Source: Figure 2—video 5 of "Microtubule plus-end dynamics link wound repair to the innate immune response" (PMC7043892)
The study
The authors use a short 405 nm laser pulse (1–3 s) to wound the lateral part of hyp7, the large syncytial cell of the skin, in living young adult worms immobilised with levamisole. They film the response inside the cell and test what microtubules do in wound repair and in the immune response to injury.

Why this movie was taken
It follows two cytoskeletal markers together in one worm, both expressed in the adult epidermis. Green is EBP-2::GFP (EB1), which binds the plus ends of growing microtubules; red is Lifeact::mKate2, which labels filamentous actin. No RNAi treatment is mentioned. It is a single merged view of a different wound from that in the companion Video 4. The printed clock is min:s, from 00:00 to 20:00; in this study the wound was generally made between the first and second image stacks. The legend gives an asterisk for the wound site and a 5 µm scale bar. The microscope type (spinning disk or confocal) is not stated for this file.

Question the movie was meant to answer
Do the distributions of EB1 and actin change after a laser wound, when and where, and how do the two signals relate in space and time?

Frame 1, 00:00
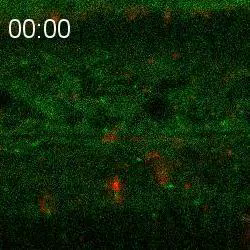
Hyp7, the syncytial cell that makes most of the worm's skin, appears to be intact and at rest here: neither cytoskeletal marker is gathered around any one point, as expected if this stack precedes the laser pulse. The cell is a thin, continuous sheet of cytoplasm holding many nuclei beneath the collagen cuticle. With no internal cell borders, it cannot discard a damaged cell; it must reseal its membrane and repair locally. In earlier work on this epidermis, wounding triggers a calcium rise, and actin then assembles into a ring that closes around the wound (PMC7855202).

EBP-2 rides only on growing microtubule plus ends, with the rest diffusing in the cytoplasm. Here it forms a dim, uneven haze with a couple of dozen brighter specks spread across the cell, more than noise alone would give. They are probably plus ends: unwounded adult epidermis is known to carry many moving EBP-2 comets (PMC5053806). This population is the baseline for any wound response. Rounded gaps in the haze are probably organelles or nuclei that exclude the protein. Lifeact marks only scattered patches, the brightest a compact spot to one side of the central region; these may be local actin accumulations or vesicles, and their presence now means they need not be wound responses.

The laser will test whether microtubule growth and actin assembly are redirected to the injury, and which arrives first.

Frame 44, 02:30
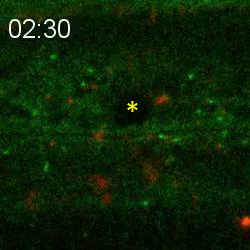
Hyp7 has now been wounded, but neither its growing microtubule ends nor its actin has yet reorganised around the injury. EBP-2 forms discrete, sometimes elongated spots spread through the cytoplasm, probably comets on growing microtubules. About as many were present before the pulse as now, so they cannot be read as a wound response. Known comets in this epidermis grow at about 0.3 µm per second (PMC5053806), so each would travel several micrometres between these 15-second time points and cannot be followed individually.

Close to the injury EBP-2 falls rather than rises: relative to more distant cytoplasm, the surrounding signal drops by about 15% by 01:30 and stays low. The wound itself is depleted of both markers, probably because cytoplasm was damaged, displaced or bleached there. A rounded gap already lay nearly at this place before the pulse, so only its roughly threefold enlargement can be attributed to injury.

Lifeact forms a compact focus beside the wound by 01:45, brightest at 02:00 and weaker by 02:30. This could be brief local actin assembly or a passing vesicle; another bright focus appears far from the wound. The brightest older patch loses about half its signal by 01:15 but persists, and no actin ring surrounds the injury.

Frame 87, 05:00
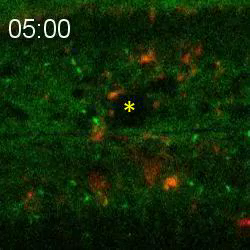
Hyp7 now begins assembling actin around the injury, as scattered patches rather than a ring. From about 03:00, new Lifeact foci appear on one flank of the wound, and by 05:00 one sits close to its edge while brighter ones lie farther out. Another, well away on the opposite flank, starts as a speck and enlarges almost in place over nearly two minutes, which suggests local filament assembly or recruitment more than transport. The focus noted earlier beside the wound fades without moving much, making a passing vesicle less likely.

EBP-2 spots remain scattered across the cytoplasm, so microtubule growth probably continues, but the signal next to the wound is still below that of distant cytoplasm. At the margin actin therefore gathers first. Some spots lie beside actin patches, and several newer patches carry both signals. Growing tips might deliver actin regulators there, but chance overlap or spectral bleed-through could also explain this.

The depleted wound centre has not clearly shrunk. From 04:30 a second dark area starts to open in previously even cytoplasm, beside an older Lifeact patch and across the lengthwise line that runs along this side of the worm. Spreading damage, a moving organelle or a local focus change could each produce it.

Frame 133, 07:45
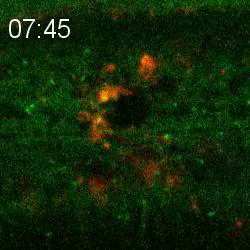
Hyp7 is now concentrating actin at the wound margin, building an incomplete arc from patches. The Lifeact focus beside the wound at 05:00 lengthens along that edge by 05:45, then brightens sharply after 06:45. Patches on the adjacent flank also grow and begin to link up, while the opposite margin remains almost bare. Several outlying patches fade, including the bright one on the far flank. Actin may be turning over there and reassembling at the edge, probably under calcium and CDC-42; in earlier work RHO-1 and myosin restrained this ring (PMC7855202). No patch is clearly seen travelling in, and some foci, such as one that peaks near 07:15, are short-lived.

A second depleted gap is now established across the lengthwise line beside the wound, about a third of the wound's area and dark for both markers. The same cytoplasm was even before 04:30, so this is a late change rather than an original feature. Apart from the older Lifeact patch beside it, it has no actin border, so if it is damage, hyp7 has not yet begun to enclose it.

EBP-2 spots persist at similar numbers. From about 07:15 EBP-2 signal rises at the wound edge where actin is brightest, minutes after Lifeact began to gather, although bleed-through remains possible. The wound's depleted centre has not shrunk, so actin recruitment precedes visible closure.

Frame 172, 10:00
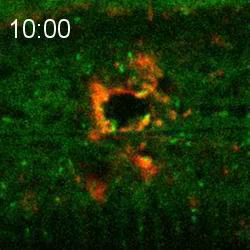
Hyp7 links its separate actin patches into a nearly complete ring and has already begun to close the injury. The two patches on the first flank fuse into a thick band by about 09:15. One arm lengthens from it along the adjacent margin, while actin on the opposite margin starts as separate foci around 08:30 and joins up. The nearby outlying patch extends a tail that meets the first arm by 10:00. The ring is therefore built from several sites, probably by local polymerisation and merging. The far side remains open, with only scattered new foci.

The depleted centre shrinks from about 08:30 and is roughly a third smaller by 10:00. The edge thus advances while the ring is still open, when no complete contractile loop exists to pull it shut; local assembly at the margin explains this more easily.

EBP-2 becomes concentrated at particular points from about 09:00–09:15: near both ends flanking the gap and at an inner corner. These are not the brightest Lifeact regions, so bleed-through alone is unlikely; plus ends or bound EBP-2 may gather where the ring is being extended. Comets elsewhere persist.

The second gap across the lengthwise line stays open, without a ring.

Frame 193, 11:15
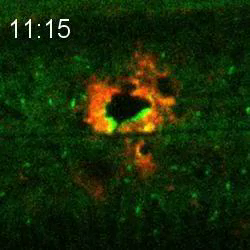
Hyp7 closes the remaining gap in its actin ring and gathers EBP-2 along the inner edge. Actin at the two ends flanking the gap thickens from 10:15, and a thin Lifeact strand joins them by 10:45; scattered foci just outside then merge into this side, so completion again looks like local assembly and linking. The ring is still uneven: by 11:15 the first flank is broad, while the arm on the adjacent margin is thin and broken by a narrow cleft.

EBP-2 enrichment at the inner corner and the far end spreads along the margin between them, forming a nearly continuous band inside the actin by 11:15. Its separation from Lifeact argues strongly against bleed-through. Dense plus ends or locally retained EBP-2 could both produce it. The final jump coincides with a dimmer background, so a focus shift may exaggerate it.

Closure continues as the band forms: the centre loses about another quarter of its area after 10:00, leaving roughly half of what was open at 07:15. EBP-2 and actin both occupy ground that was depleted earlier. Comets continue elsewhere, and the second gap across the lengthwise line remains open.

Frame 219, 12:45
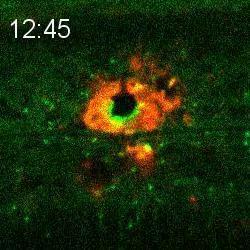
Hyp7 is now closing the wound: the depleted centre shrinks steadily and rounds up, its long axis falling to a little over half its 11:15 length by 12:45. The Lifeact ring's outer border hardly moves while its inner border advances, so the ring widens inward. That fits actin polymerising at the inner edge better than a purse-string drawing in the whole ring. In earlier work on this epidermis, closure depended on CDC-42 and Arp2/3 rather than myosin contraction.

EBP-2 moves in with the edge, its separate segments joining into a smooth crescent, while Lifeact fills the zone it vacates. Plus ends, or retained EBP-2, may therefore mark where actin is added next. The band's persistence makes a focus artefact unlikely. The opposite margin lacks clear EBP-2 and keeps a narrow cleft, yet it also advances, so visible enrichment is not needed everywhere.

A nearby actin patch repeats this in miniature: EBP-2 gathers at its small gap, which fills.

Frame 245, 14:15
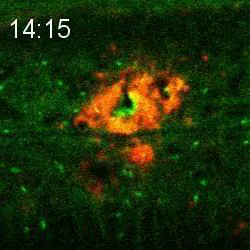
Hyp7 has nearly closed the wound, and closure is lopsided. The open centre shrinks from a round hole to a small wedge as the EBP-2 crescent advances from the margin beside the lengthwise line toward the cleft in the opposite margin, with Lifeact filling in behind it. The crescent also breaks symmetry: EBP-2 fades from one side wall by about 13:30, leaving actin there, but persists at the base and climbs the other wall. The cleft stays poor in both markers, so this margin may lack the local machinery or membrane that assembly needs.

The outer border is now reshaping, losing a shoulder and extending a pointed corner, but does not contract as a whole. Actin turnover with inward assembly still fits better than a purse-string.

The small patch just across the lengthwise line loses its EBP-2 spot by 13:45 and becomes a compact Lifeact disc, suggesting that EBP-2 enrichment ends once a gap is filled. Actin meanwhile curls around another small gap beside the main ring, where EBP-2 becomes clearer on the inner edge by 14:00. The larger second gap, open since about 05:00, still has no ring. EBP-2 spots persist elsewhere in the cytoplasm.

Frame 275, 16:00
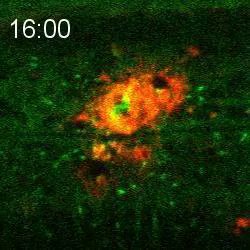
Hyp7 has filled nearly all of the wound centre, and EBP-2 now occupies the last space inside a closed collar of actin. Its crescent spreads across the remaining wedge, leaving a dim core by 15:15 and a compact patch by 15:45, which Lifeact then narrows from outside. EBP-2 therefore still leads and actin follows, though plus ends and retained protein remain indistinguishable. Refilled cytoplasm alone would not explain a patch brighter than its surroundings. Neither marker reports whether the membrane has sealed.

The cleft closes by about 15:15, and signal from both markers then lies along its line, so my suggestion that this margin lacked assembly machinery now looks wrong; it was only slower.

The actin's pointed corners fade or retract and its outline rounds up, so peripheral disassembly, perhaps with some contraction, now accompanies inward assembly. The neighbouring actin patch merges with the collar, though its small gap persists with EBP-2 on one edge. The compact Lifeact disc fades while a new patch carrying both signals grows nearby from 15:00, showing that actin is still turning over.

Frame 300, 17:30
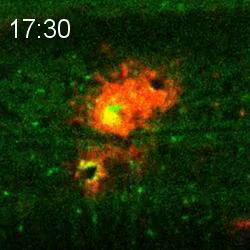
Hyp7 has almost finished filling the main wound and now starts to enclose the second gap across the lengthwise line, which opened near 04:30–05:00 and stayed unringed for more than ten minutes. In the main wound, EBP-2 fades from the far side wall and condenses into a small central cap beside a broader EBP-2-rich area. Lifeact there is no brighter than in the rest of the collar, so this is EBP-2 concentrated within actin rather than a joint focus. Actin thus enters EBP-2-rich territory without displacing it, unlike the earlier lead-and-follow sequence. Retained EBP-2 or a dense plus-end cluster remains possible.

At the second gap, a short strip carrying both markers appears at 16:15. It strengthens by 16:30, flanks two sides by 17:00 and nearly encircles the hole by 17:30, with EBP-2 strongest along the inner edge. Here the two markers arise almost together, and assembly is quick once begun; the delay came before it. The gap may be secondary damage or a displaced organelle, and what triggers enclosure now is not visible. Intervening actin patches disperse meanwhile, perhaps freeing subunits.

The small gap beside the main collar loses most of its edge EBP-2 yet stays open, so EBP-2 loss does not reliably mark filling, as I suggested at 14:15.

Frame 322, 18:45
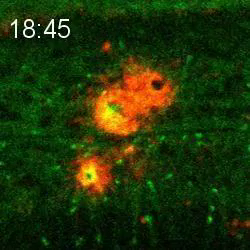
Hyp7 is closing its second ring quickly: the gap across the lengthwise line is fully encircled by 18:00 and shrinks to a pinpoint by 18:45. EBP-2 tightens into a dense inner collar overlapping Lifeact, while actin spreads outward as a ragged halo. A hole that narrows as its ring widens again argues against a simple purse-string and favours local assembly. The gap was only about a third of the wound's area, and its edge moves inward at a broadly similar speed, at most about twice as fast, so size explains much of the quick closure.

The gap beside the main collar makes a useful contrast: actin now surrounds it solidly, yet without clear EBP-2 on its edge it narrows only slightly while the second gap nearly vanishes. An actin surround alone is therefore not sufficient for rapid filling, although this gap may be an organelle rather than damage.

In the main wound, the EBP-2-rich area dims and spreads along its side wall, and the EBP-2 cap shrinks, perhaps as retained protein disperses. Ragged outer actin is lost and the outline smooths, consistent with peripheral disassembly. EBP-2 spots persist across the cytoplasm, so microtubule growth probably continues.

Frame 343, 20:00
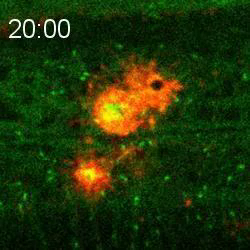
Hyp7 finishes filling its second gap: the pinpoint left at 18:45 fades into a compact core carrying both markers, with actin still ragged around it. In the main wound, the EBP-2-rich area draws in from the side wall into a rounder central patch. The EBP-2 cap beside it persists, so my reading at 18:45 that it was dispersing was premature. Plus ends or retained EBP-2 may mark where remodelling continues, though membrane sealing remains unseen.

The small gap beside the collar stays dark but becomes rounder and about a third smaller, with no clear EBP-2 edge. It could be a slowly closing hole or an organelle being pressed on or covered by the surrounding actin; the markers cannot separate these. Actin around it grows a pointed extension and a frayed border, while the patch between the two wounds thins into a strand, so the network is still reorganising.

Overall, EBP-2 comets are present before injury and throughout. At the main wound actin patches gather first, EBP-2 concentrates at the edge minutes later, and it then lines the front as actin assembles inward. That order is suggestive, but only disrupting microtubules could test cause.

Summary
Hyp7 is a syncytium with no internal cell borders, so it must repair a wound within its own cytoplasm. Before wounding (00:00), EBP-2 forms a haze with scattered specks, probably growing microtubule ends, and Lifeact marks only scattered patches. By 02:30 the wound is depleted of both markers; EBP-2 spots are no more numerous than before, and EBP-2 next to the wound is slightly reduced. Actin patches gather from about 03:00, form a partial arc at the margin by 07:45, and link into a nearly complete ring by 10:45–11:15. EBP-2 rises at the edge from about 07:15 and concentrates distinctly inside the ring from about 09:00–09:15.

The depleted centre begins shrinking near 08:30, while the ring is still open. It is a third smaller by 10:00, about half by 11:15, and almost filled by 16:00. From 11:15 to 12:45 Lifeact advances inward while its outer border stays nearly fixed. This favours local polymerisation, probably the CDC-42 and Arp2/3 kind known here (PMC7855202), over purse-string contraction. Later the outline rounds up, so some contraction remains possible. A second gap opens near 04:30–05:00, gains a ring only from 16:15, and is filled by 20:00. Neither marker shows whether the membrane has sealed.

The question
Yes, both distributions change, and the movie answers where and when, but not cause. No general EBP-2 increase is detectable in the first minutes; comets are normal in unwounded epidermis (PMC5053806), and in a companion wound (Video 3) they fall sharply just after the pulse, then recover. At the margin, actin gathers first (from about 03:00), EBP-2 follows (07:15–09:15), and EBP-2 then lines the inner edge with Lifeact outside it (12:45). Finally EBP-2 is surrounded by actin and partly overlaps it (16:00, 20:00). So actin leads in recruitment, but EBP-2 leads at the inward-moving front. This is one worm without an unwounded control, 15-second intervals are too long to follow single comets, and dense signal cannot separate plus ends from retained EBP-2.

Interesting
1. A second gap appears minutes after the pulse in cytoplasm that had been even, stays unringed for over ten minutes, then is encircled and nearly filled in about two and a half. It could be secondary damage or a displaced organelle. Its smaller size explains much of the quick closure, because its edge moves only as fast as, or up to about twice as fast as, the main wound's. The delay is clear, its cause unknown. A membrane marker plus second wounds of matched size at varying delays would test whether repair is primed or held back.

2. The small gap beside the main collar is surrounded by actin but remains open at 20:00, after losing its edge EBP-2. It narrows slowly, so it could be a slowly closing hole or an organelle being covered; I am unsure which. Nuclear, lysosomal and membrane markers would identify it.

3. EBP-2 lines the main wound unevenly, forming a crescent (12:45), yet the opposite margin also advances. EBP-2 may assist assembly without being required everywhere. The asymmetry is clear, its function a guess. Tubulin imaging, single-comet tracking and local microtubule disruption, with closure speed measured per margin, would test it.

